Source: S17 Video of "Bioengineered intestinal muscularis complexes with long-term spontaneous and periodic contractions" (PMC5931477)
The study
The authors isolate cells from the intestinal smooth muscle layers of 3- to 7-day-old mice (a mixed population called intestinal muscularis cells, IMC), culture them in a serum-free "muscularis medium" that they developed, and examine which cell types are kept and how the cultures behave.

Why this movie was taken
To test the medium together with a scaffold. IMC were seeded (1 million per scaffold) on a collagen-coated sheet of aligned electrospun poly-caprolactone fibres. No stimulus is mentioned. Two clips play one after the other, labelled in the frames: Day 21 (00:00-00:30) and Day 28 (00:30-01:00), both in real time, 40x, at room temperature (22-25°C). The image is grayscale and looks like transmitted light; the paper uses phase contrast for cells without GFP, but the caption does not state the mode, and no marker is named. There is no scale bar; the methods give a field of about 3.7 mm² at 40x. The caption calls it one representative sample, but whether both clips show the same region is not stated. No structure in the frames is labelled.

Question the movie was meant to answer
Does the cell-seeded sheet move or stay still at each of the two days, and if it moves, where, how and with what timing?

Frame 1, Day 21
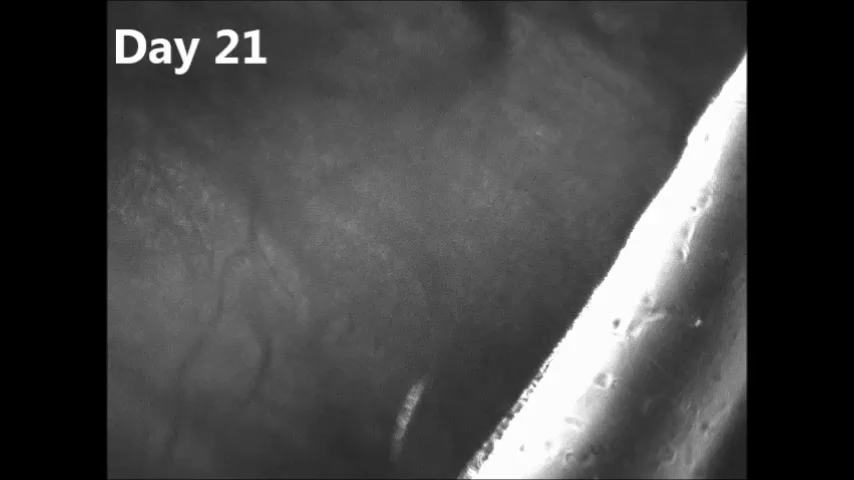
The system is a rebuilt piece of gut muscle: mixed cells from neonatal mouse intestinal muscularis, grown for three weeks on a collagen-coated sheet of aligned poly-caprolactone fibres. Such a preparation can include smooth muscle cells, interstitial cells of Cajal (ICC), enteric neurons, glia and fibroblast-like cells, though nothing here is labelled to show which survive. In intact gut, ICC generate slow waves that spread through gap junctions to smooth muscle; calcium entry then drives actomyosin shortening, and enteric neurons adjust the output. The collagen gives cells a grip, and the fibres could align their pull, so coordinated contraction might bend or drag the sheet. With no stimulus mentioned, any rhythmic movement would suggest activity arising within the culture, probably slowed by room temperature.

At Day 21, the dim, mottled expanse is probably the cell-seeded scaffold, which scatters transmitted light so strongly that individual cells cannot be resolved. Its darker, wavy lines could be folds or cell strands. The sheet ends at a sharp, finely rough border; the small bodies in the brighter area beyond may be cells on the dish, or debris. That border is a good marker for displacement, but one frame cannot show whether the muscle is contracting or quiet.

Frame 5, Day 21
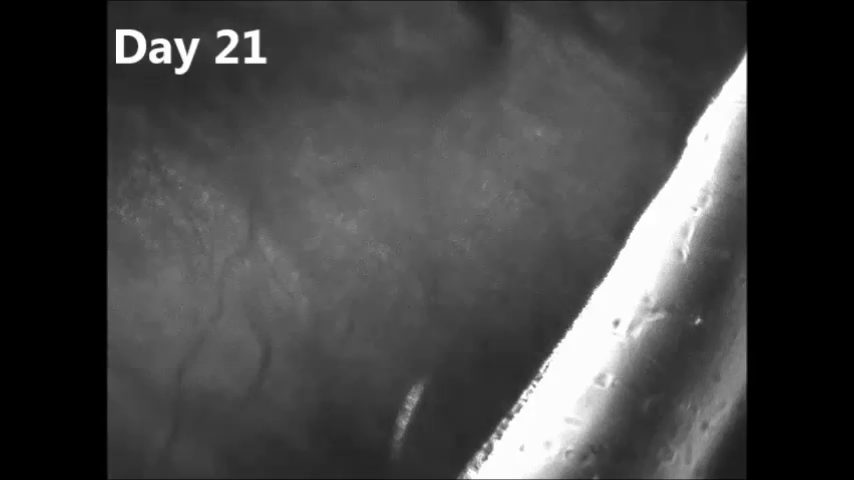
The muscle sheet shows no net shortening over this interval: its border keeps the same position and contour against the small bodies beyond it, and the dark strands within the sheet keep their course and spacing. The mottled texture looks slightly crisper, but without any displacement this is more likely video compression than cells changing shape.

Stillness here does not mean the cells are inactive. Two moments could both fall between contractions, or at the same phase of a rhythm. The smooth muscle could also be holding steady tone, or pulling too weakly or with too little coordination to bend the poly-caprolactone fibres, since force on a stiff support need not produce visible movement. Pacemaker activity without enough calcium entry to drive shortening would look the same, and room temperature probably slows any rhythm. So far, Day 21 gives no evidence of sheet-wide contraction.

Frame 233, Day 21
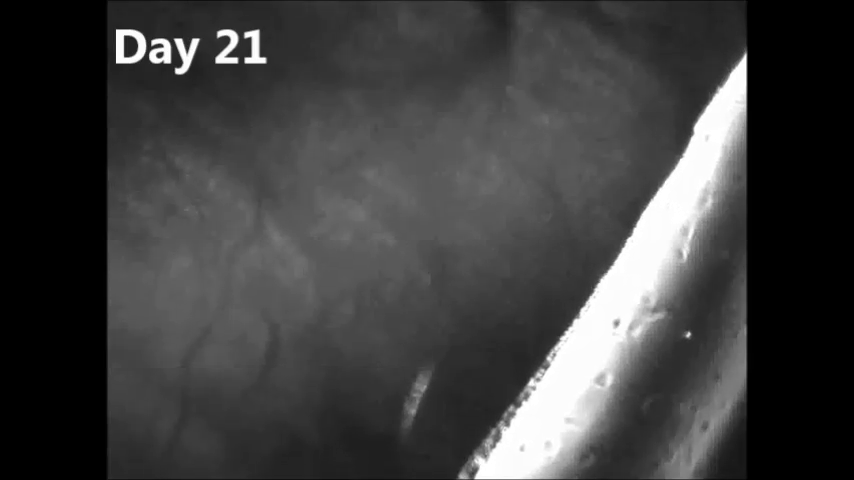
The muscle sheet has begun to beat. After about half a second of near-stillness it swings along its border, returns and swings again, three times out in this interval, with roughly 2.5-3 seconds between turns. A notch in its border, the dark strands and the slit-like bright gap shift together by about 30-45 µm per swing, if the frame is the full stated field, while the attached bodies beyond it stay put, so this is not stage drift. Its rough rim broadens on the way out and narrows on the way back, as though the edge tilts or curls.

The reversals fit cycles of shortening and relaxation: calcium entry drives actomyosin pulling, then cells relax while the elastic fibres recoil. Because the strands and gap move together with little change in spacing, the cells in view are probably being carried largely by contraction elsewhere. A loose particle beyond the border moves to and fro, opposite to the sheet at each turn, probably in medium stirred by it. Coordinated smooth muscle, perhaps paced by ICC, is the likely source; passive rocking of a loose scaffold remains possible, but three evenly spaced swings without fading make a single disturbance unlikely.

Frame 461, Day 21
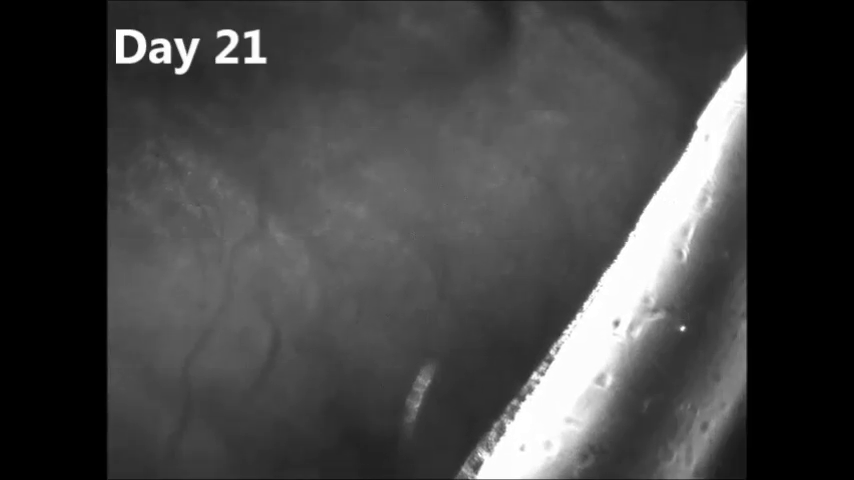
The muscle sheet is now cycling repeatedly, about every 2.7 seconds, and its beat is growing. Its notch, strands and bright gap travel together along the border, then return to nearly the same place three times in this interval, while the attached bodies beyond it stay put. The rough rim widens at one end of each swing and narrows at the other, so the edge probably tilts or lifts once per cycle.

The outward swings lengthen from about 30 to nearly 60 µm, if the frame is the full stated field. More muscle cells could be joining each beat, each could be pulling harder as calcium entry rises, or the scaffold could be working loose; the movement alone cannot separate these. The loose particle moves opposite to the sheet, which supports my guess that displaced medium carries it.

Swings that return without fading argue against a scaffold settling after a single disturbance, and motionless attached bodies argue against vibration of the dish. They fit coordinated smooth muscle shortening, then relaxing as calcium is cleared and the elastic fibres recoil. ICC pacing or rhythmicity in the muscle itself could set the beat. Strand spacing still barely changes, so the shortening cells remain unlocated.

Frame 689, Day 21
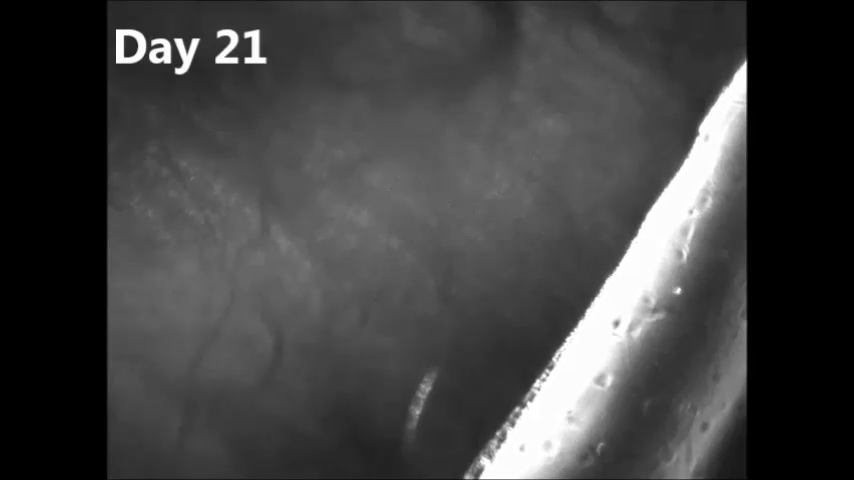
The muscle sheet keeps cycling at the same pace, but it no longer comes fully back: it creeps along its border and outward as it beats. Each return of the notch, strands and bright gap stops short of the one before, and the swings, after one of the largest early on (over 50 µm if the frame is the full stated field), shrink to about 30 µm by the end. The attached bodies hold still, so the sheet itself has shifted. The loose particle still reverses opposite to the sheet, so medium is being pushed back and forth.

A beat riding on a creeping baseline could mean that muscle tone is rising or falling beneath the phasic contractions, or that the pulling has walked a loosely held scaffold to a new resting place. Stiffer contact there could also shorten later swings.

The bright gap blurs and the rim broadens at the far end of each swing, and both sharpen on return, so the sheet probably moves through the focal plane as well as sideways. That favours bending or rocking, as expected if muscle cells shorten on one face or in one region and elastic fibres restore its shape. Repeated calcium entry and clearance could drive this without a stimulus; whether ICC, coupled smooth muscle or neurons time it cannot be told here.

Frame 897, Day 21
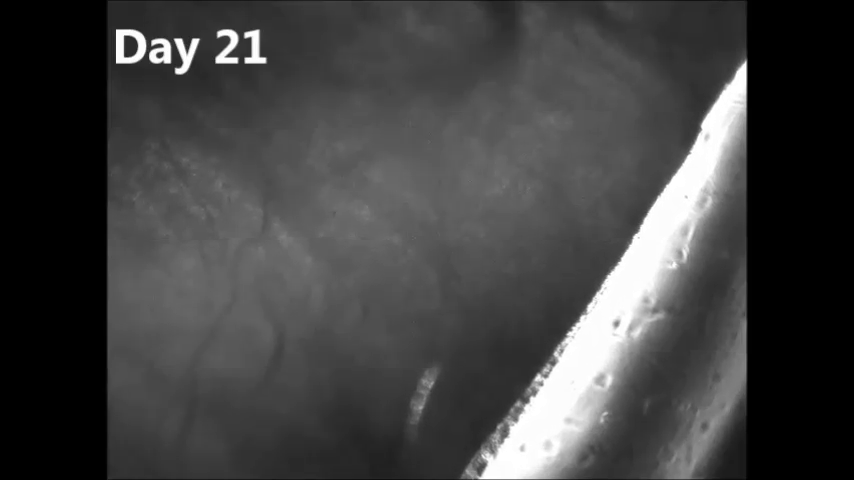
The muscle sheet is still cycling, but its beat has weakened. Its notch and bright gap now swing only about 10-20 µm, if the frame is the full stated field, roughly a third of their earlier range, and move little for about two seconds before a new swing begins as the interval ends, with the rim broad again. Strand spacing again holds nearly constant, as it would if the sheet were bending or being carried by cells shortening elsewhere.

The loose particle's travel also falls to about half, which is what medium would do if pushed less. It still turns back as the sheet goes out, while drifting slowly along the border in the direction the sheet has crept. The muscle may be pulling less, with less calcium entering per beat or fewer cells recruited, or the scaffold may have come to rest where it bends less easily.

The timing changes less than the size: the clearer beats still come every 2.5-3 seconds, about 22 per minute across the clip. A preserved rhythm with weaker output suggests that the pacemaker is separate from the strength of pulling. In intact mouse intestine, slow-wave contractions come about 37 times a minute (PMC7817771), so ICC pacing slowed by room temperature fits, though nothing here identifies the pacemaker.

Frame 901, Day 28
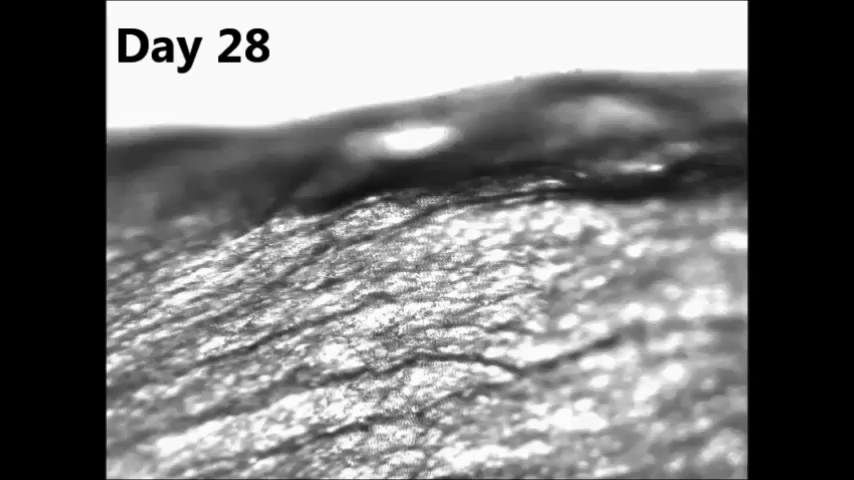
The culture is now a week older, and this is a cut to a second clip, so the change in appearance is not something the sheet did while being watched. The view may be of a different region, and brightness cannot be compared as a measure of cell number.

At Day 28 the sheet has a clear grain: dark strands and fine streaks run roughly parallel, obliquely to its border. This probably reflects the aligned poly-caprolactone fibres, with cells possibly lying along them; muscle cells oriented this way would add their pulls along one axis. Only part of the surface is in focus, and a dark, blurred band with bright gaps lines the edge, so the sheet is probably curved or folded there. Sustained muscle tone or traction by fibroblast-like cells could curl it, but so could handling.

One frame cannot show whether the Day 21 cycling persists. The strands and the bright gap in the rim will serve as landmarks, although no attached bodies are visible beyond the edge as a fixed reference.

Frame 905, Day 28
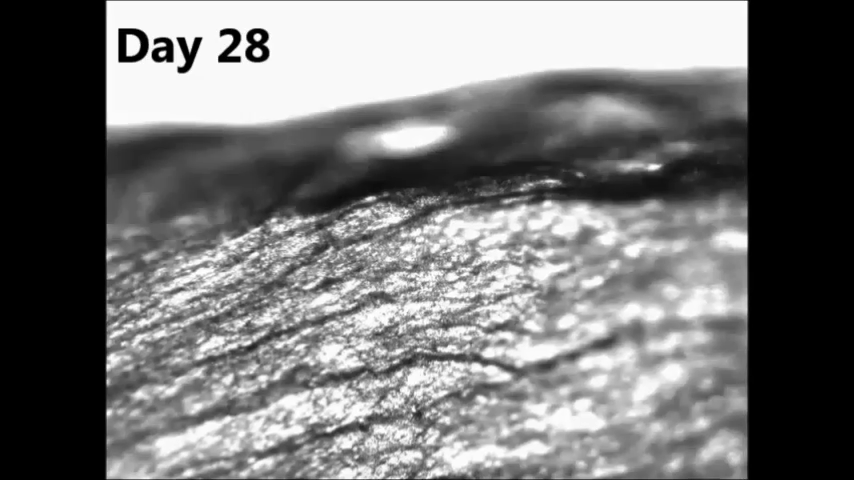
The Day 28 sheet may already be moving. The blurred rim and its bright gap lie slightly farther out than an instant before, and the in-focus surface has shifted a little in the same direction along the border, by only a few micrometres if the frame is the full stated field. The dark strands keep their course and spacing, so the cells along the scaffold's grain are not visibly shortening in this region. If real, the shift would mean that the sheet is being carried as a piece, as it was at Day 21, with its curled edge moving somewhat more. But the crisper texture is probably video compression recovering after the cut, which could also redraw a soft edge.

This interval is very brief, a fraction of a second, so it says little about the culture's rhythm: the muscle could be relaxing, just starting to pull, or holding tone. The rim's return, or a larger excursion, would be needed to call this part of a cycle.

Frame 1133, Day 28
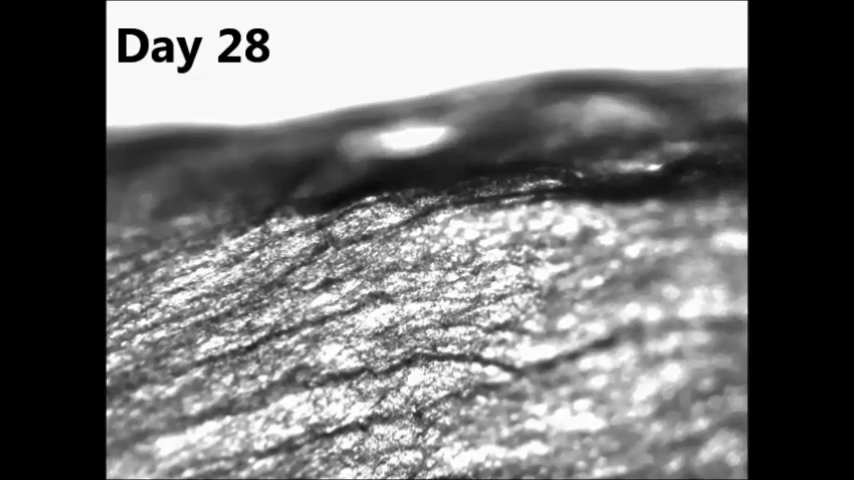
The Day 28 sheet is beating, and it moves as a whole. The strands along the grain slide together about 10-12 µm along the border, if the frame is the full stated field, and return, while the blurred rim and its bright gap dip toward the sheet and swing back out in step. Three dips fall in this interval, 2-3 seconds apart, with the return between the first two only partial, as if one relaxation were cut short by the next pull.

The strands keep their spacing almost exactly as they travel, so the cells in view are mostly carried along rather than shortening against one another. The rim moves nearly twice as far as the surface, so the curled margin probably bends as the sheet slides.

The swings are smaller than most of those at Day 21, but the rhythm is similar. This need not mean that the muscle has lost contractility: a folded edge may be stiffer, matrix laid down by fibroblast-like cells could resist bending, or this region may lie far from the active cells. Repeated, evenly spaced turns fit smooth muscle shortening and relaxing, though with no fixed body in view, rocking of the whole scaffold cannot be excluded.

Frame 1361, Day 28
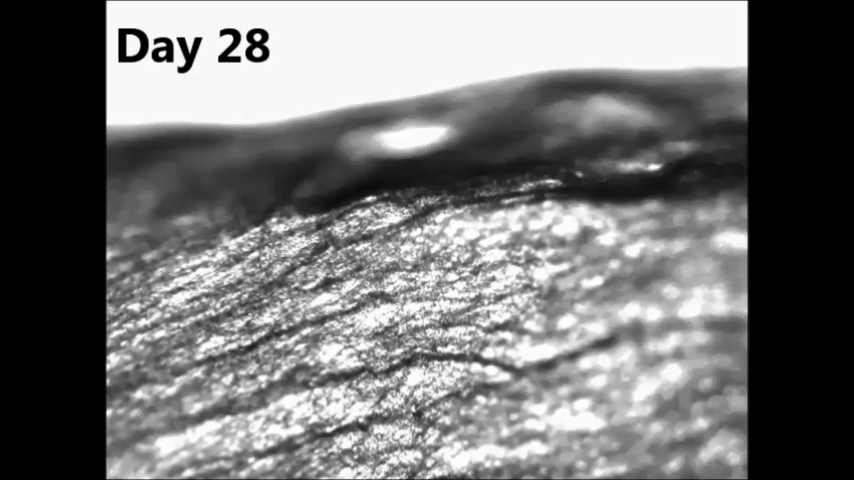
The Day 28 sheet keeps beating as one piece, about every 2.5 seconds. Three full cycles follow one another: the surface along the grain slides along the border by 10 µm or so, if the frame is the full stated field, and returns, while the outer contour of the rim draws in and moves back out in step. The margin travels about 20 µm, though its blur makes that figure rough.

The strands, the fold and the rim reach their turning points together, within a fraction of a second. No wave of contraction is seen crossing the sheet; either the active cells are well coupled, or a pull from one place moves the whole stiff sheet at once. Strand spacing hardly changes, which favours the second. Aligned fibres would pass a pull along the grain efficiently, and the motion does run mostly along the border and roughly along the grain.

Smooth muscle is probably shortening and relaxing with each cycle, the fibres' elasticity returning the sheet. The movement remains smaller than most Day 21 swings, though a different region could account for that. The steadiness of the rhythm argues against random trembling of a loose edge.

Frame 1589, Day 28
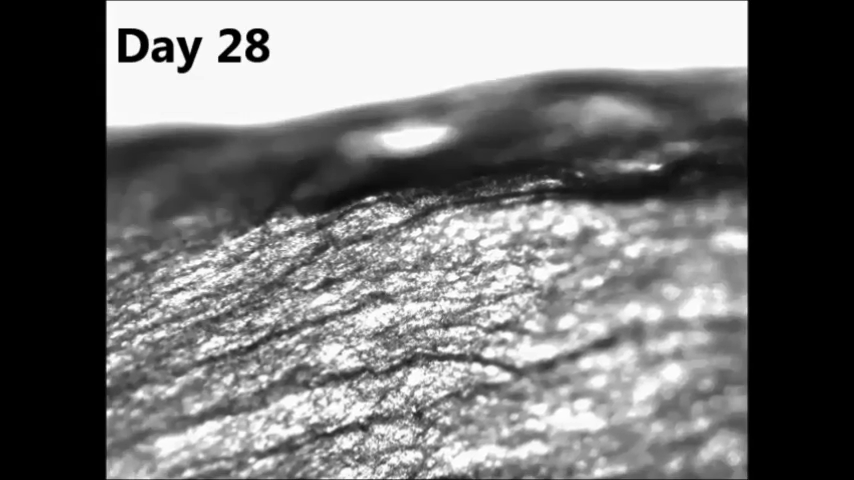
The Day 28 sheet keeps its rhythm and makes its largest swing so far. The first beats are modest, with one return cut short halfway. The rim then draws well in toward the sheet and swings out within about a second by some 25 µm, if the frame is the full stated field, while the strands along the grain slide about 14 µm with it. The next beat follows in time, and the sheet is moving back out as the interval ends.

Beat size therefore varies while the spacing of beats stays near 2.5 seconds. A steady pacemaker driving a variable number of muscle cells would do this, since each slow wave sets the time of a contraction but not how many cells reach the threshold for strong calcium entry. An incomplete relaxation followed by a bigger movement could also be mechanical, with strain stored in the elastic fibres and then released.

Which direction is the pull and which the recoil cannot be told. The active cells could lie in the folded rim or outside the view, because the strands still travel together without clear shortening between them. ICC, coupled muscle and neurons remain possible sources of timing.

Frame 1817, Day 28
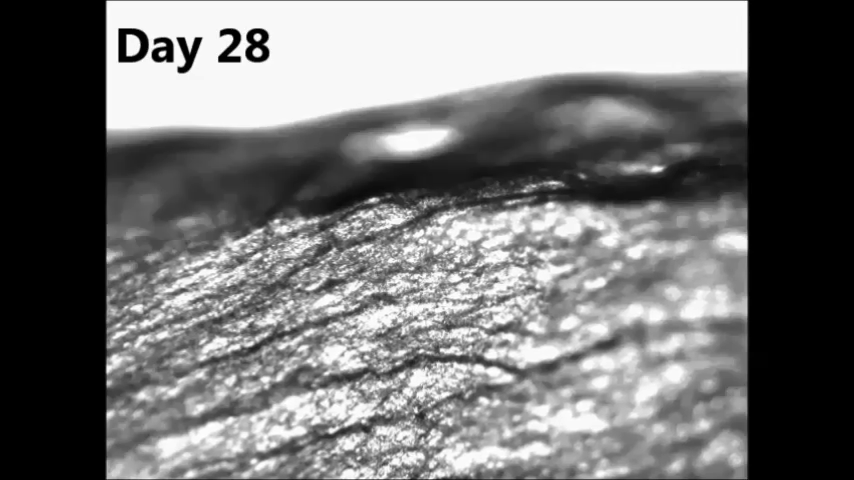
The Day 28 sheet goes on beating to the end of this interval, with surface and margin moving together. The rim and its bright gap draw toward the sheet, ease only partly back, draw in again, then swing out fully and return, ending on the inward side. The strands along the grain slide along the border with each of these movements, by about 12 µm at most if the frame is the full stated field, and keep their spacing.

The two inward movements joined by a partial return suggest that the muscle began its second shortening before it had fully relaxed, as happens when calcium is not cleared between beats, though the elastic scaffold could produce the same shape. Near the end the sheet stays inward longer, without a new return.

So the sheet moves as a whole at both ages, with beats about 2.7 seconds apart at Day 21 and 2.5 at Day 28. Most Day 21 swings were larger, but that clip ended with beats as small as these, so the difference need not mean lost contractility; region, folding and stiffness could also explain it. The rhythm is clear, but neither ICC nor neurons can be credited with it.

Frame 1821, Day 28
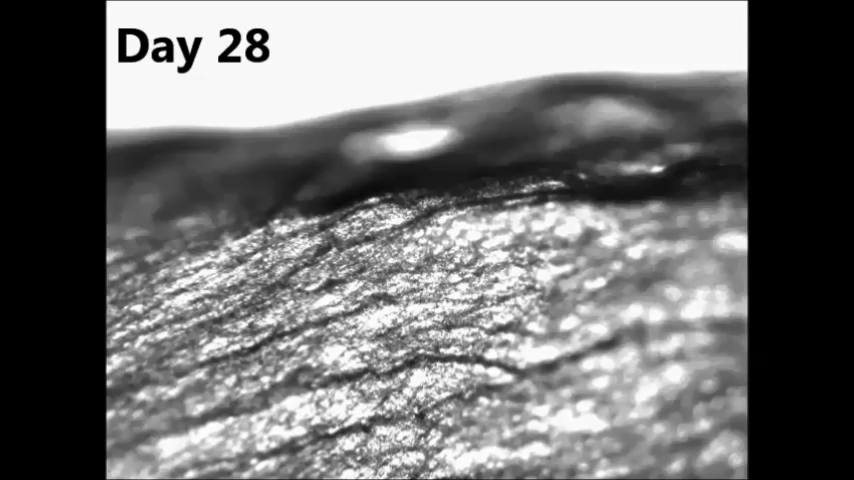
The Day 28 sheet does not visibly move over this last interval. The margin, the bright gap in the fold and the dark strands along the grain all hold their places, so no cell in view shortens or relaxes enough to bend the scaffold. The interval is a fraction of a second, right at the end of the clip and with the sheet resting on the inward side of its swing, so the stillness fits a pause between beats, steady tone, or a turning point. It is not evidence that the muscle has stopped.

The overall reading is repeated beating of the whole sheet at both ages, at a similar pace, with larger swings for most of the Day 21 clip. Smooth muscle cycling between calcium-driven shortening and elastic recoil remains the likely source. Whether the difference in size reflects age, region or a stiffer fold, and whether ICC set the timing, would need matched regions, calcium imaging or a blocker of contraction.

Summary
Neonatal gut muscle cells, grown on aligned elastic fibres, can pull through their collagen attachments and bend the sheet if they shorten together. Calcium entry would drive each shortening, and calcium clearance plus fibre recoil would restore the sheet. No cell type or calcium signal is shown, so this mechanism is inferred.

In the Day 21 clip (00:00-00:30), after about half a second of near-stillness, the sheet swings repeatedly along its border. Notch, strands and bright gap travel together while attached bodies beyond the edge stay put. The swings grow to a maximum between about 13 and 18 seconds, the sheet creeps along its border, and from about 23 seconds the swings shrink to roughly a third. The rim broadens and narrows, so the edge probably tilts, and a loose particle moves opposite to the sheet, probably in displaced medium.

In the Day 28 clip (00:30-01:00), the whole visible sheet also beats throughout. The strands slide together along the border while the folded margin draws in and swings out in step, moving farther than the surface. The last interval, a fraction of a second, shows no movement. Different regions, stiffness or age could explain the smaller swings.

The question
Yes: the sheet moves at both days, rhythmically. At Day 21 it swings along its border about every 2.7 seconds (22 per minute), by about 30-60 µm until about 23 seconds and 10-20 µm after that, if the frame is the full stated field. At Day 28 it beats about every 2.5 seconds (24 per minute): the surface slides 10-14 µm and the margin moves about 20-25 µm, in phase. Single intervals vary by about a fifth of a second around these means, and some Day 28 returns are only partial. Motionless attached bodies exclude stage movement at Day 21; Day 28 has no such reference. In the authors' other movies, dish cultures in the same medium beat roughly 15-27 times a minute, while serum cultures hardly move, so muscle contraction is the likely cause. It is not proven here, and neither the pacemaker nor the active cells are identified.

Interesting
1. Rhythm and strength come apart. At Day 21 the swings grow and then shrink while the beat interval changes little, and at Day 28 full and partial beats alternate irregularly near one pace. A pacemaker such as ICC may set the time while muscle recruitment sets the size, although a scaffold that shifts or stiffens could do the same. Both rates lie below the 37 or so contractions a minute of intact mouse intestine (PMC7817771), as cooling would predict. Calcium imaging while warming the dish would test this.

2. The loose Day 21 particle swings several times farther than the sheet, in the opposite direction, and its travel shrinks when the sheet's does. This suggests that the culture pumps nearby medium. I am confident of the movement, less so that the sheet drives it. Tracer beads, before and after blocking L-type calcium channels with nifedipine, would test this.

3. Strand spacing barely changes at either age, while the edge moves more than the interior. The cells in view may be carried by active cells elsewhere, or may bend the sheet instead of shortening it in plane. Strain mapping of the whole scaffold, following one marked region from Day 21 to Day 28 with stiffness measurements, would locate the active cells and show whether the smaller Day 28 swings reflect age.

